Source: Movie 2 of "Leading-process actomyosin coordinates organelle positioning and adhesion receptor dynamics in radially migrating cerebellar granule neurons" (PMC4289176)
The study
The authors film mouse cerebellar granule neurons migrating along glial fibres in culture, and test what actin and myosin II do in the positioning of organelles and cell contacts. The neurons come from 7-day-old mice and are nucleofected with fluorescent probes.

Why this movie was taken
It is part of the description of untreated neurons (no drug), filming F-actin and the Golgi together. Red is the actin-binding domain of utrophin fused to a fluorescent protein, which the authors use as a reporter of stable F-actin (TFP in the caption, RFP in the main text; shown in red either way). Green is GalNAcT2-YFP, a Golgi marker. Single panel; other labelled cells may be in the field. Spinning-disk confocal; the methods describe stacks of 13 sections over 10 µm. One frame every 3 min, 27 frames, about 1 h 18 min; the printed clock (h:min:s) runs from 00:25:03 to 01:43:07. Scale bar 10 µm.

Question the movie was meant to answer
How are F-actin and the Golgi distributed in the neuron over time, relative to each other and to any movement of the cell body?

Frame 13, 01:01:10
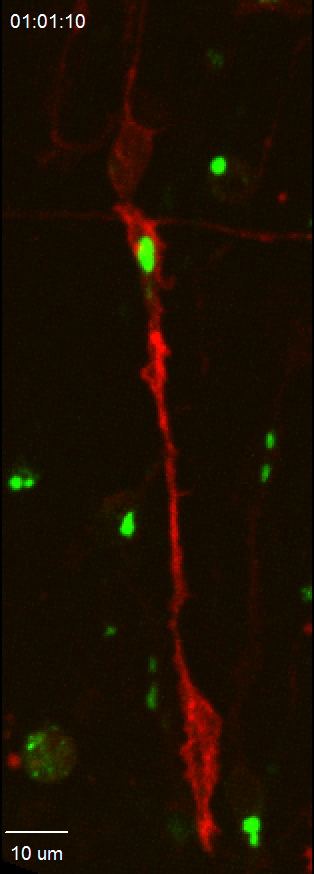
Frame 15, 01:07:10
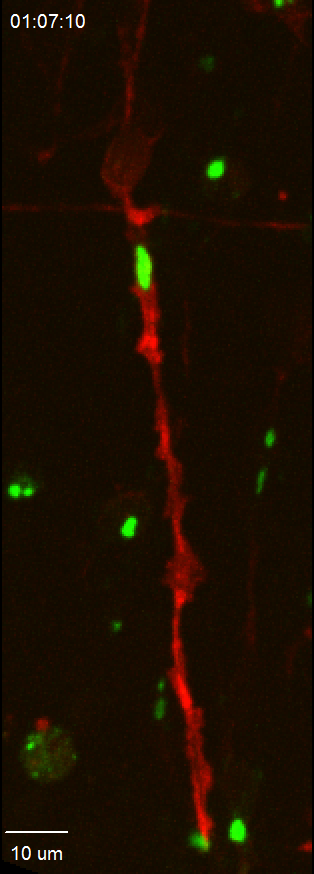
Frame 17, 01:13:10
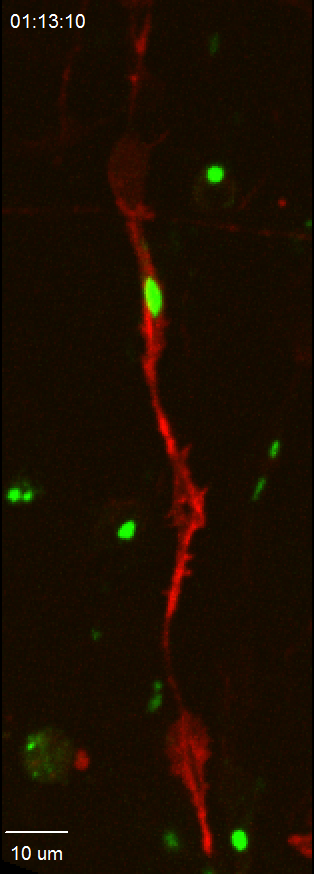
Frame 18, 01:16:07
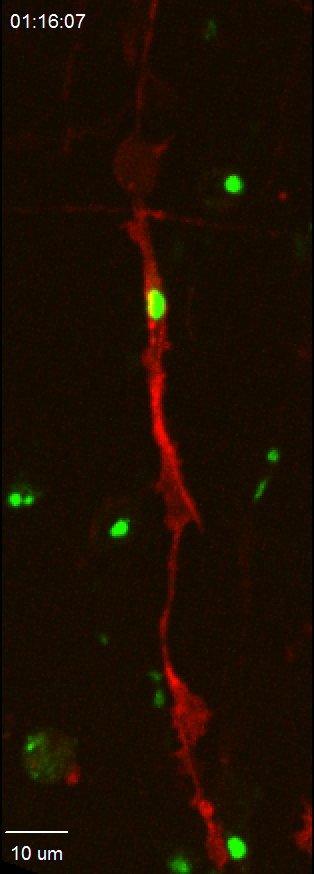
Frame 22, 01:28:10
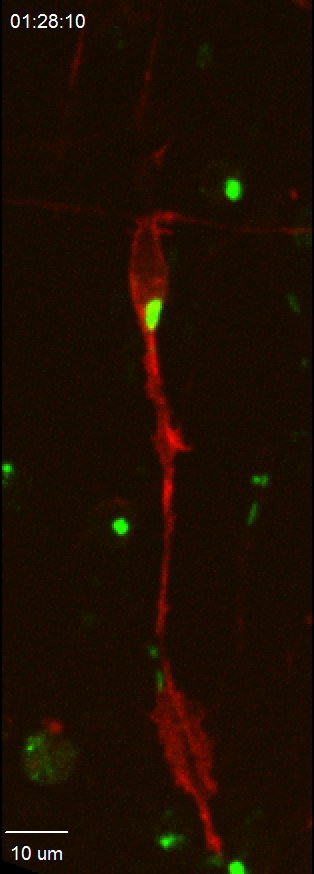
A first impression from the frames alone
The nucleus tapers into the neck, rounds up again, then passes through in a later fast step. Seen: the nuclear region tapers toward the neck in frames 16-17 but is round again with a waist in front in frame 18. It widens the neck in frames 20-21 and clears the crossing by frame 22, moving about 9-10 µm in the last interval. Golgi and nucleus afterwards stay together. Inference: this resembles a failed and then a successful passage through a constriction, with elastic recoil between. The two-step pattern could then be a response to a local barrier, and coupled movement the default once it is cleared. The nucleus is inferred from the dim soma, and this is one cell.

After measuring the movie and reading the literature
Neuron cell body reshapes before it jumps
In one filmed migrating nerve cell the body tapers, rounds up and stretches again before jumping past a crossing fibre, and since a second cell with no visible crossing fibre also waits round and then stretches forward, the fibre need not be the cause.

No test here can establish cause: the nucleus is unlabelled, frames are 3 min apart, unlabelled glia and axons are invisible, and there is one passage in one cell. What follows is seen unless marked.

The shape change is real. The dim soma is tapered in frames 16-17 (aspect ratio 1.84, 1.76), nearly round in frame 18 (1.23), tapered in frame 19 (1.88) and stretched in frame 21 (2.59). A second mask agrees on frame 18 (1.20) but differs on frame 20 (2.39 against 1.59). The neck behind the crossing fibre is about 5-6 µm wide in frames 16-17, 2 µm in frame 18 and nearly 6 µm in frames 20-21, although the frame 20 value depends on threshold. The final step is 6-9 µm in 3 min. Drift is about 0.5 µm.

The first reader inferred a failed, then successful, squeeze with elastic recoil. The timing suits this: the soma front meets the fibre in frames 16-17, falls back about 3.6 µm in frame 18, then crosses. Against it, the thin neck lies 2-3 µm behind the fibre and was present in frames 13-15, before contact; frame 15 was also rounded; and no clear hourglass forms at the fibre in frames 20-21.

Other movies give a mixed answer. A round or short wait followed by elongation and a jump appears in 3 of 5 opened, one cell each. The brief entry and withdrawal appears in 0 of 5, which counts against calling it routine. Only Movie 3 is a usable control: its F-actin label shows no crossing process, yet its soma waits round for about 42 min and then enters elongated. Movie 1 could not show a fibre, and Movie 11 has a neighbour in the path. Movie 27 is incomplete and Movie 21 negative.

I infer the known two-stroke cycle acting on a deformable soma, at about 70%. A barrier at the fibre remains possible, at about 15%. Rotation or tilt may contribute to frame 18, whose projected area is lowest; Movie 1's nucleus also turns as it shortens.

The source paper plots the pause and jump (Figure 1C) and prints frames 16, 18 and 21 (Figure 1B) without discussing soma shape or fibre in the passages read. Figures 2-10 and Figures S1-S4 were not opened. PMC11310688 reports frequent backward nuclear steps in this cell type, and PMC7080992 reports rotation and deformation. What is left is one new example of a known kind. A nuclear label, 10-20 s sampling and many crossings compared with open stretches would decide.

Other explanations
1. The fibre is a local barrier, with failed then successful passage and elastic recoil (about 15%). For: contact timing; actin spurs at the fibre in f15-22; 0 of 5 other movies show the same brief withdrawal. Against: the waist lies 2-3 µm behind the fibre and predates the contact; no clear notch during passage (6.2-6.3 µm wide just behind it in f21); Movie 3 waits and jumps without a visible crossing. Not refuted, since recoil and unlabelled obstacles cannot be measured.
2. The fibre contact is an adhesion site: spurs persist and the rear stays attached in f22-23 (by eye). Compatible with the favoured reading; untested.
3. Rotation or tilt of an ovoid nucleus makes f18 look round (about 30% as a contribution, not exclusive). For: projected area is lowest at f18, and Movie 1's nucleus turns sideways as it shortens, so its AR change is partly rotation too. Against: minor axis rises to 7.3 µm. No z-stack is available to decide.
4. Segmentation, drift, focus or exposure artefact (under 5%): two masks agree on f18 and drift is about 0.5 µm.

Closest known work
Nearest opened: PMC11310688 (opened by passages): nuclei of the same cell type move forward with frequent backward steps at 30-s sampling, under dynein and kinesin-1. Same: fallback before net advance. Differs: organotypic and reaggregate cultures, no single crossing fibre, soma shape cycle not described in the passages read.
PMC4289176 (opened by passages, with Figure 1): the same cell; pause and jump plotted, soma shapes printed, not analysed.
PMC7080992 (opened by passages): review; granule-cell nuclei rotate often and deform extensively in tissue constrictions, citing Wu et al. 2018, which I did not find or read.
PMC5331215 (opened by keyword, no match on nuclear shape words): two-stroke nucleokinesis in granule neurons.
PMC9376816 (abstract only): nuclei bypass slender obstacles by local invagination without being impeded.
PMC11790904 (abstract only): membrane tension and somal translocation against barriers.
Left as new: one event in one cell, a taper-round-taper-jump cycle at a crossing fibre.

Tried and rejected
The first soma masks merged soma with bright neck or lost the soma; replaced by topmost-component and dim-interior masks. The first Movie 3 segmentation picked up the timestamp; repeated, where f40 and f43 fail and f11-14 and f36-42 include neck. Movie 11 masks after f19 are not used. Movie 21 was negative, Movie 27 incomplete. My earlier wording that none of the comparison cells had a visible barrier was too wide and is withdrawn for Movies 1 and 11. Elastic recoil cannot be measured at 3-min sampling. Two literature searches returned nothing closer on granule-cell nuclear deformation.

